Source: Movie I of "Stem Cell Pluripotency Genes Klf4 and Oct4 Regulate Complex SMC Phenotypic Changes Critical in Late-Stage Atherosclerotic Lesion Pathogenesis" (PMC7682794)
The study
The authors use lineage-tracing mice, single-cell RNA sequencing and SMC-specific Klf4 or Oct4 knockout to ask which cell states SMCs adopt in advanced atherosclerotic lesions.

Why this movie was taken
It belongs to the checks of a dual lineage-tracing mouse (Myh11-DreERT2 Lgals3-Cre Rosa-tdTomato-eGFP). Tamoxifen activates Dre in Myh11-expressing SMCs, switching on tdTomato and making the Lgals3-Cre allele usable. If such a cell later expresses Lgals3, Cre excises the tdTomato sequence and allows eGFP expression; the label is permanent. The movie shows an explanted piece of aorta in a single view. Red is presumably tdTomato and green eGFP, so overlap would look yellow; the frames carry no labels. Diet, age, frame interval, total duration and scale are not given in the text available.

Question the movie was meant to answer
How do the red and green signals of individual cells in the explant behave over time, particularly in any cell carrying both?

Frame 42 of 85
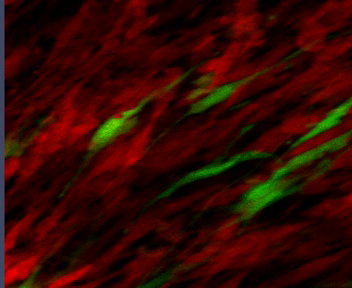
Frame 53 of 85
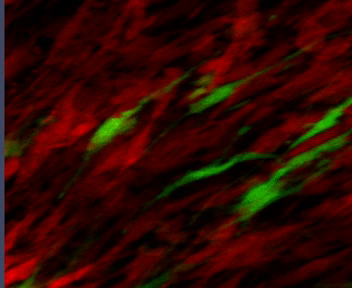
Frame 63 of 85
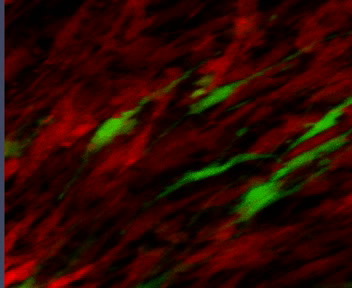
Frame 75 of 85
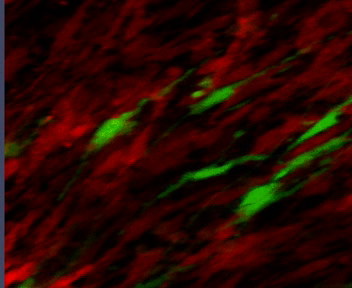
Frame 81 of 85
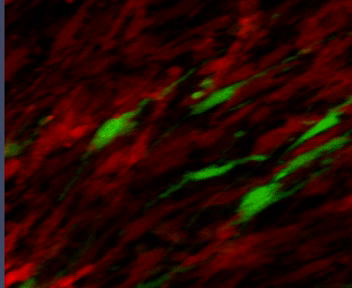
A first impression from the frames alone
EGFP-positive cells gather their cytoplasm into compact bodies late in the movie. Seen: the broad cell becomes smaller, brighter and sharper-edged while the link to its upper process thins. The wavy cell's middle thickens and brightens while its upper end shortens to a blunt tip. My earlier measurement found little loss of total eGFP in the broad cell. Inference: roughly conserved signal in a smaller area fits contraction or retraction better than loss of protein. The cause could be myosin-driven contraction, loss of adhesion in the explant or light damage, and a depth change may contribute.

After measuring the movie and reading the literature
Cells of both colours shrink back during imaging
In a film made to watch a red label fade in aortic cells, most of the bright areas measured, green and red alike, became narrower, and the red faded about as much in cells that had not turned green; what made the cells narrow is untested.

Three things must come first. No test of cause is possible here: there are no z-stacks, viability dye, second light dose or myosin inhibitor. The second movie only partly agrees: its green regions do not compact overall (6 of 16 narrower, 7 of 16 wider). And in that movie edges sharpen almost everywhere (15 of 16 green, 17 of 18 red-only), as refocus or flattening would also cause.

What is seen in the main movie is narrower but real. The broad cell's half-peak area falls from 985 to 731 pixels and its peak rises from 146 to 171, with eGFP sum down only 6%. Its lower spur withdraws, its neck thins and side processes bead. The wavy cell's middle brightens, but it narrows instead of thickening; signal leaves its arms while the middle gains, and its bright tip moves only a few pixels. Narrowing starts before frame 46.

Counting corrects the first reader's title. In the main movie 11 of 13 green regions narrow by more than a tenth, and so do 27 of 36 red-only regions, against 0 of 36 red-only and 3 of 13 green in an early comparison. Thus the change is not confined to eGFP cells, although fading background may inflate the red counts. Regions come from automatic segmentation and may be parts of cells. In movie II, 12 of 18 red-only regions narrow, processes bead and gaps open, while the double-labelled star cell doubles its half-peak area.

The best-supported reading for the main movie is retraction of edges and thin processes, independent of reporter colour. Light stress is the likeliest trigger, by inference. tdTomato falls to 0.44 in red-only regions and 0.45 in green ones, while eGFP is nearly kept; bleaching explains this simply and implies a real light dose. General culture stress is not excluded. Stronger myosin pulling is unproven; the nearest paper I opened, Knoll et al., found that light relaxes fibroblast force before shape changes.

The source paper reports only red loss in double-positive cells. Its explant figure shows stills, and Supplemental Figures XIV and XV and Figures 4 and 5 do not address shape. What is left as new is small: an ordinary kind of retraction, undescribed, in these movies, and a caution that the main movie's red fading is not specific to transition cells. Movie II may contain some extra loss in labelled cells (0.58 versus 0.66, p=0.18). The paper's flow, CyTOF and tissue evidence does not depend on these movies.

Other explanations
(1) Focus or depth change, or flattening: about 20% as main cause in the main movie, higher in movie II. Against my reading: edges sharpen in 15 of 16 green and 17 of 18 red-only movie II regions, a field-wide change that refocus would give; blurring the last image reproduces the first with 7-10% residual variance for two movie II cells, and 13% for the broad cell. For my reading: in the main movie edges sharpen in only 1 of 13 green and 18 of 36 red-only regions, and new beads and lost links appear.
(2) Stronger myosin contraction: about 20% as the driver; untested. Knoll et al. saw force relaxation before shape change under light, so loss of tension or adhesion is at least as likely.
(3) General culture stress (temperature, pH, drying): about 30%; not separable from light.
(4) A behaviour peculiar to eGFP+ cells: about 5%; 27 of 36 and 12 of 18 red-only regions also narrow.
(5) Fading of diffuse red background making red regions look narrower: may inflate the red-only counts; cannot be excluded, as no background control exists. It does not apply to the green counts.
(6) New eGFP: not for the broad cell (sum -6%); the mid-green box rises about 8%.

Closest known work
Nearest: PMC4686977 (Knoll 2015; passages opened). Same: cells under fluorescence light later change shape, edge retraction and smaller spread area being their visual cues. Differs: single fibroblasts on gels with measured dose; force relaxation precedes shape change. Left as new: only that such retraction is present, undescribed, in these two reporter explant movies (less clearly in movie II's green cells), alongside red fading in red-only cells. PMC8718804 (passages opened): blue light alters PC3-GFP motility; morphology called a blunt readout. Same: light stress in GFP cells; differs: motility, cancer line. PMC12738901 (search opening only): cell-size change as a phototoxicity readout. PMC7682794 (source, opened): reports only loss of red. A search for filmed aortic explants gave no retraction report.

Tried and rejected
Scripts in checks failed wholly or partly and were rerun. The first wavy-cell segmentation merged with a neighbour late on and is not used. The low-threshold tip trace jumped to another process at frames 13-35 and is not used. Thin-process widths at fixed x were too noisy as a focus control. The earlier wording that movie II simply repeats the effect was narrowed after counting. Movie II double-labelled pixels fade more than red-only ones when matched for brightness (0.28-0.49 vs 0.41-0.63); part comes from the spreading star cell, whose green also falls, but real excess loss is not excluded. The star cell widens (425 > 847; ratio 1.94), against retraction. The small-noise check was weaker for main-movie green regions (3 of 13 already below 0.9 at frame 8).

